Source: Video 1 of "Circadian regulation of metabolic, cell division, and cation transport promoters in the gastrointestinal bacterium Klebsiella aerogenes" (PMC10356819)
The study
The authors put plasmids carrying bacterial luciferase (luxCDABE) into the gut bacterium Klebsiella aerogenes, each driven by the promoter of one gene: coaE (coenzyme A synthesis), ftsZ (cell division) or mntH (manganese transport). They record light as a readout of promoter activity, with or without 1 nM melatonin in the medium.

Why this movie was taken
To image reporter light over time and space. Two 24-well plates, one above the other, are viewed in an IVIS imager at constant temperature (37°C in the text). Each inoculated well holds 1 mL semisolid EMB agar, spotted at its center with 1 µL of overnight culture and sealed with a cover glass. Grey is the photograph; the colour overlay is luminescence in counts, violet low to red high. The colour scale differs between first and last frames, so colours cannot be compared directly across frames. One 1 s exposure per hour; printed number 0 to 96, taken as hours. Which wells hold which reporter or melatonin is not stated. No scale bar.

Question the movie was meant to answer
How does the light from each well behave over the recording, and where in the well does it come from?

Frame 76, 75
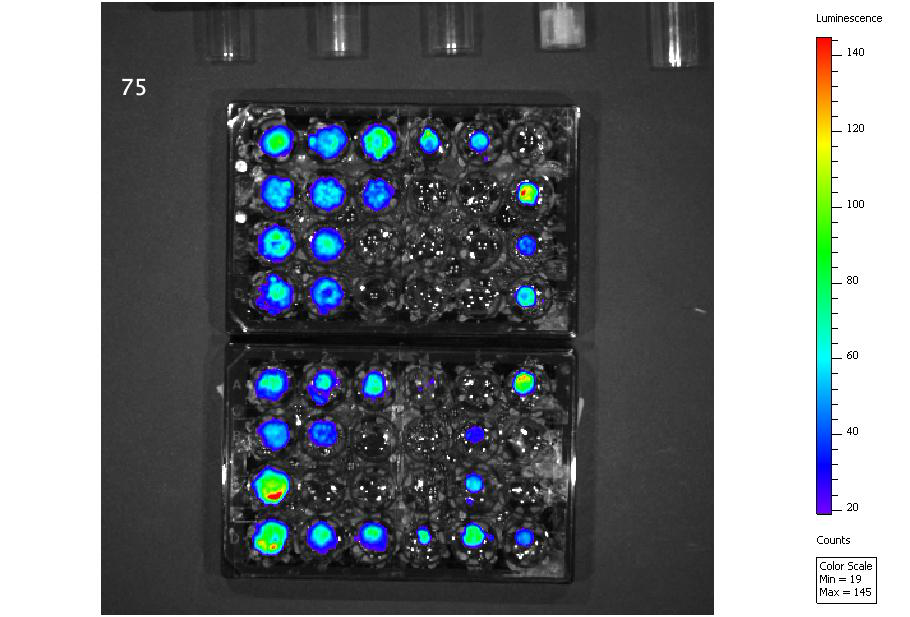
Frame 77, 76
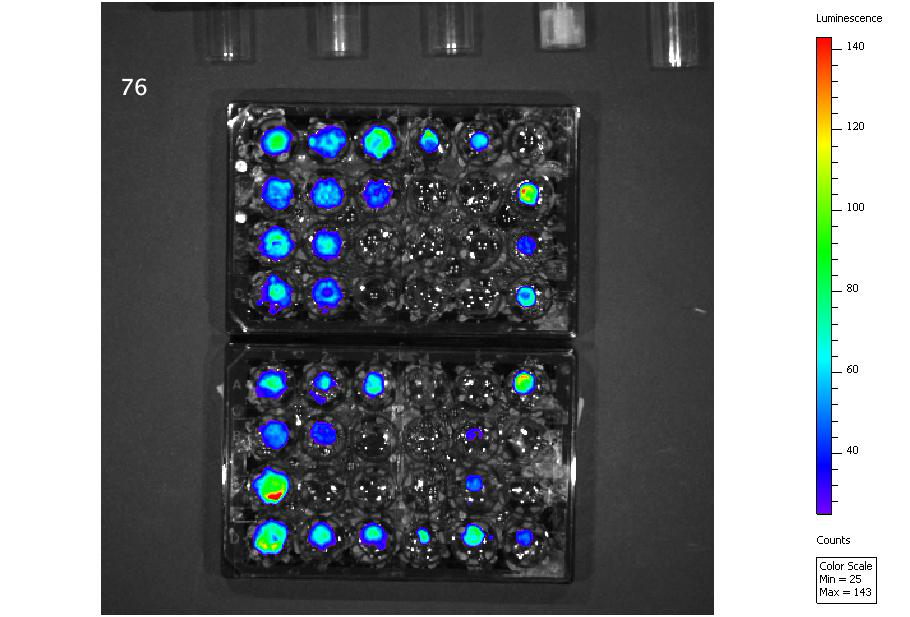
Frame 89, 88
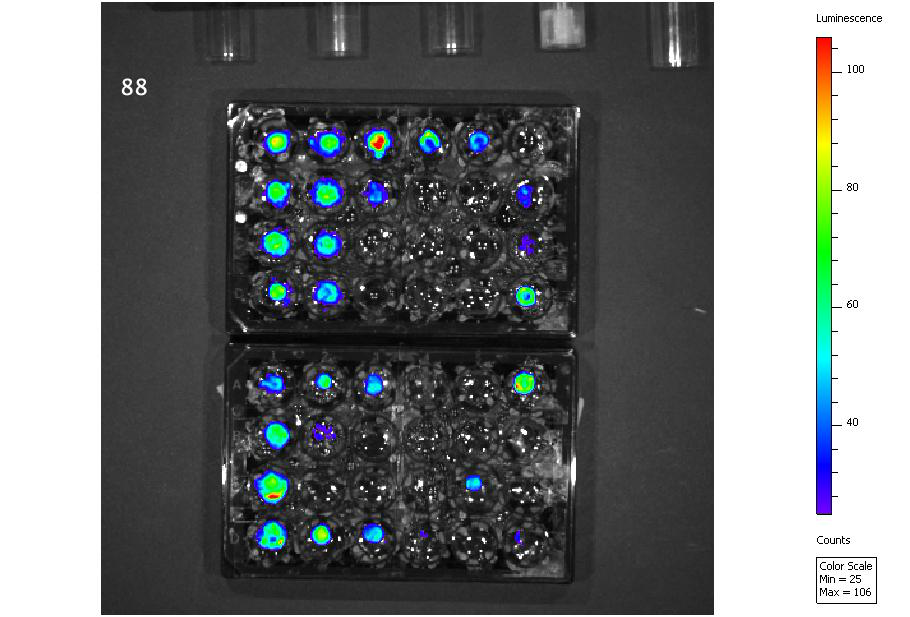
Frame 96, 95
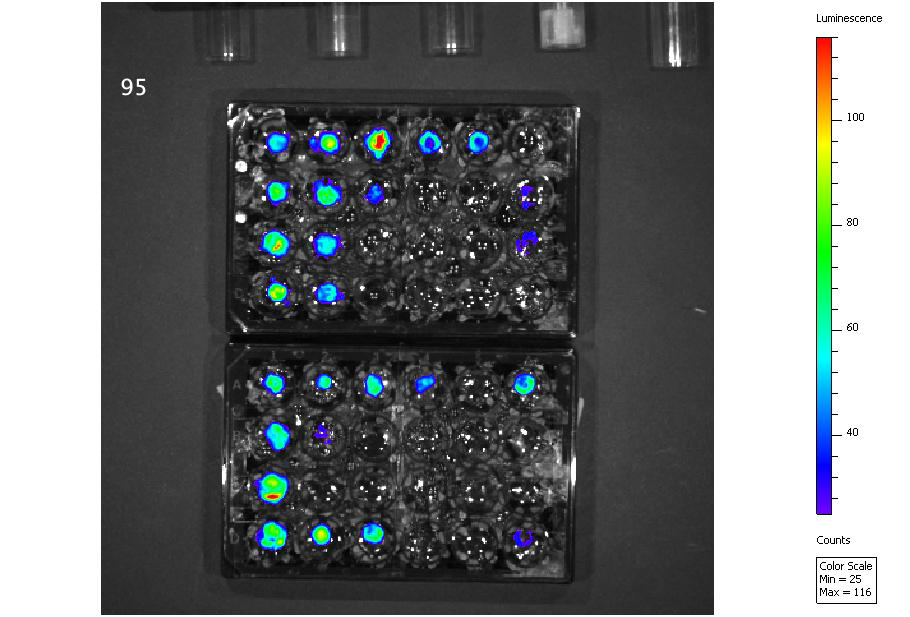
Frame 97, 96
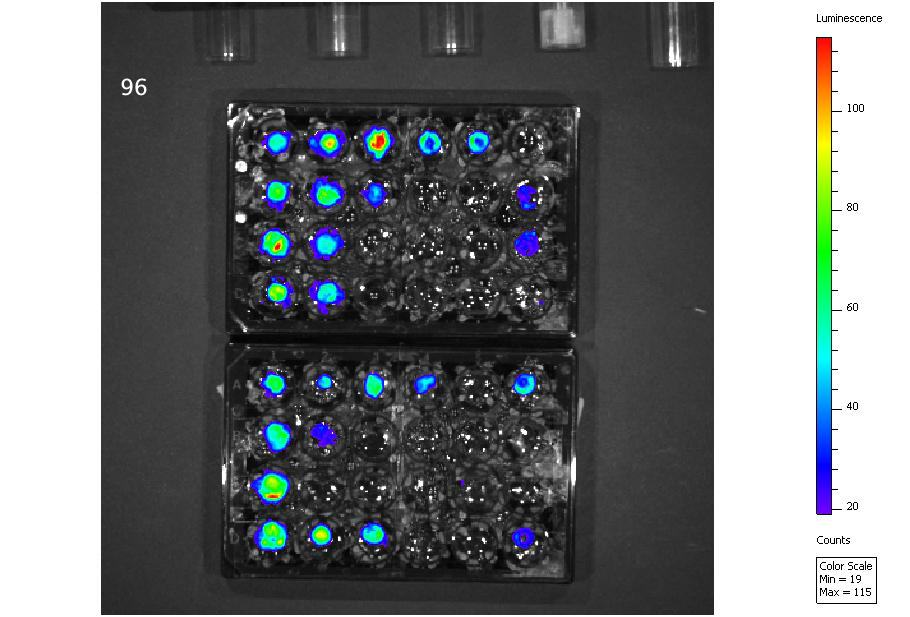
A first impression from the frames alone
A colony nearly dark for about 17 h relights at the same site, in the same oblique shape. Seen: A4 faded as a narrow oblique bar (clock 60-69), was almost nothing from 73 to 90, then climbed from specks to about 45-50 counts by 95-96. The threshold was fixed at 25 from 90 to 95. The relit patch has the same place and slant as the fading one, while A6, in the same row, dimmed. Known: lux light needs O2, FMNH2, aldehyde and intact cells. Inference: the original cells, not a newcomer, kept or remade luciferase, and something resupplied them. Alternatives are regrowth on material from dead neighbours (a late GASP-like subpopulation), a plasmid or promoter change, or a clearing light path. Long darkness therefore does not equal death here.

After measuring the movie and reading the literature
One faded glowing colony lights up again
In 1 of 21 wells whose glow had dropped out of the display for hours, a colony of light-producing gut bacteria glowed again after about 15 hours on nearly the same patch; why it did so, and whether its cells had survived or regrown, was not tested.

A bacterial colony that stops glowing is easily taken for dead. In this movie, 21 of 48 wells had gone dark on the display by clock 90; one of them, lower A4, lit again. That is a single event, and its cause is untested: no oxygen, viable counts, raw counts or changing photograph exist for it.

What is seen is solid. Converting colours to counts, A4 falls from about 150 at clock 60 to 32 at 72, has no coloured pixel from 76 to 89, then grows from 9 to 257 pixels and from 25 to about 49 counts between 90 and 95. The display floor stayed at 25 from 76 to 95. The other 20 dark wells showed nothing at the sampled late hours. The centroid moves little and the long axis is 29° before and 33° after. But the brightest part moved, and after centring, the shape matches two other wells slightly better than A4's own earlier patch. Same place and slant, yes; a unique shape, no.

'Dark' means below 25 counts, against a peak of several thousand. The hidden minimum may be near 7-8 counts at about clock 82, by extrapolation only.

The most likely cause is recovery of light output in surviving cells. Upper A6 drops below the floor at clock 30 and exceeds 700 counts an hour later, so light here can be interrupted, by metabolism, oxygen or optics. Luciferase needs oxygen and the authors suspect falling O2. A shared late rhythm is a weaker idea than it first looked: only 10 of 27 other lit wells rose by more than 10%, 11 were flat, 4 fell and 2 vanished, although the paper's averaged ftsZ curves do peak near 93 h.

Regrowth of a few survivors would leave the same footprint, so 'original cells, not a newcomer' is not established. Optical clearing cannot be excluded by photograph, because one still is reused from frame 26 to the end.

The paper reports wells losing signal on day 4 and live counts staying high while light falls up to 48 h; no passage read mentions a return. If wells are numbered down columns, A4 would be missing from the legend of Fig 1B' (inference). What is new is one undescribed relighting. It is a modest curiosity; raw counts, oxygen and plating of dark wells would decide it.

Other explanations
1. Regrowth of a few survivors, perhaps on material from dead neighbours (GASP-like or not), about 25%. For: 4.5 h light doubling suits slow growth; it starts as two specks that fill the footprint; brightest point moved. Against: nothing specific; brighter cells and more cells cannot be told apart here, and no genetics exist.

2. Light-path change (condensation, slipped agar, cover glass or grease), about 17%. For: rapid whole-well blackouts such as upper A6, and lower C3 half-dark in frame 25 but bright in frame 26 across the restart, could be physical. Against: A4's change is slow and smooth. The photographic test cannot be run: the grey photo is replaced only between frames 25 and 26 and is then one still to the end.

3. Shared late upturn alone (circadian or instrumental), about 6%. For: 10 of 27 lit wells rise. Against: 17 of 27 do not, and A6 beside it falls.

4. Plasmid or promoter change, about 5%. Against: paper reports no significant plasmid loss over 6 days. Not tested in A4.

5. Threshold, noise, cosmic ray or spill from A3, about 2%. Against: fixed floor, seven successive rising hours, separate patch, no such return in 20 dark wells.

The first reader's 'original cells, not a newcomer' is not established: descendants of a few survivors would look the same, though place and slant argue against contamination arriving elsewhere.

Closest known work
Nearest opened paper: PMC10356819, the source. Same wells; reports signal loss, late detrended cycles and CFU rising while light falls. What is left as new: one well's return after about 15 h below the display floor, visible in its Video S1 but not described in the text read.
PMC4709092 (opened, matched passages only): same species, motA-lux, damped circadian light in sealed dishes; no dark-then-relit colony in the passages read.
PMC5750040 (opened, matched passages): modelled light 'quenching' in Vibrio jasicida colonies, possibly oxygen-linked, on a scale of about 30 s; no return after hours in the passages read.
PMC8791185 (opened, matched passages): GASP in V. harveyi over weeks; bears on the regrowth rival, no light-off/light-on colony in the passages read.
PMC6067836 (opened, matched passages): bacterial luciferase needs reduced flavin, aldehyde and oxygen.
PMC8858994 (not opened, abstract): delayed, heterogeneous regrowth of E. coli from stationary phase.
PMC5619816 (not opened, abstract): lux light differs from gene expression.
Ten searches of open papers found no relit lux macrocolony; this is a limited search.

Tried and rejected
First crop was A2, not A4, not used. First decoding script failed on colour-bar position, redone. Threshold change rejected for 76-95. Photographic check of plate movement or clearing could not be run: one frozen still after frame 25. Unique shape match rejected: correlation ties other wells before centring and is rank 3 of 31 after. Plate-wide synchrony tested and found weak: 10 of 27 wells rise. Literature searches gave no direct match.

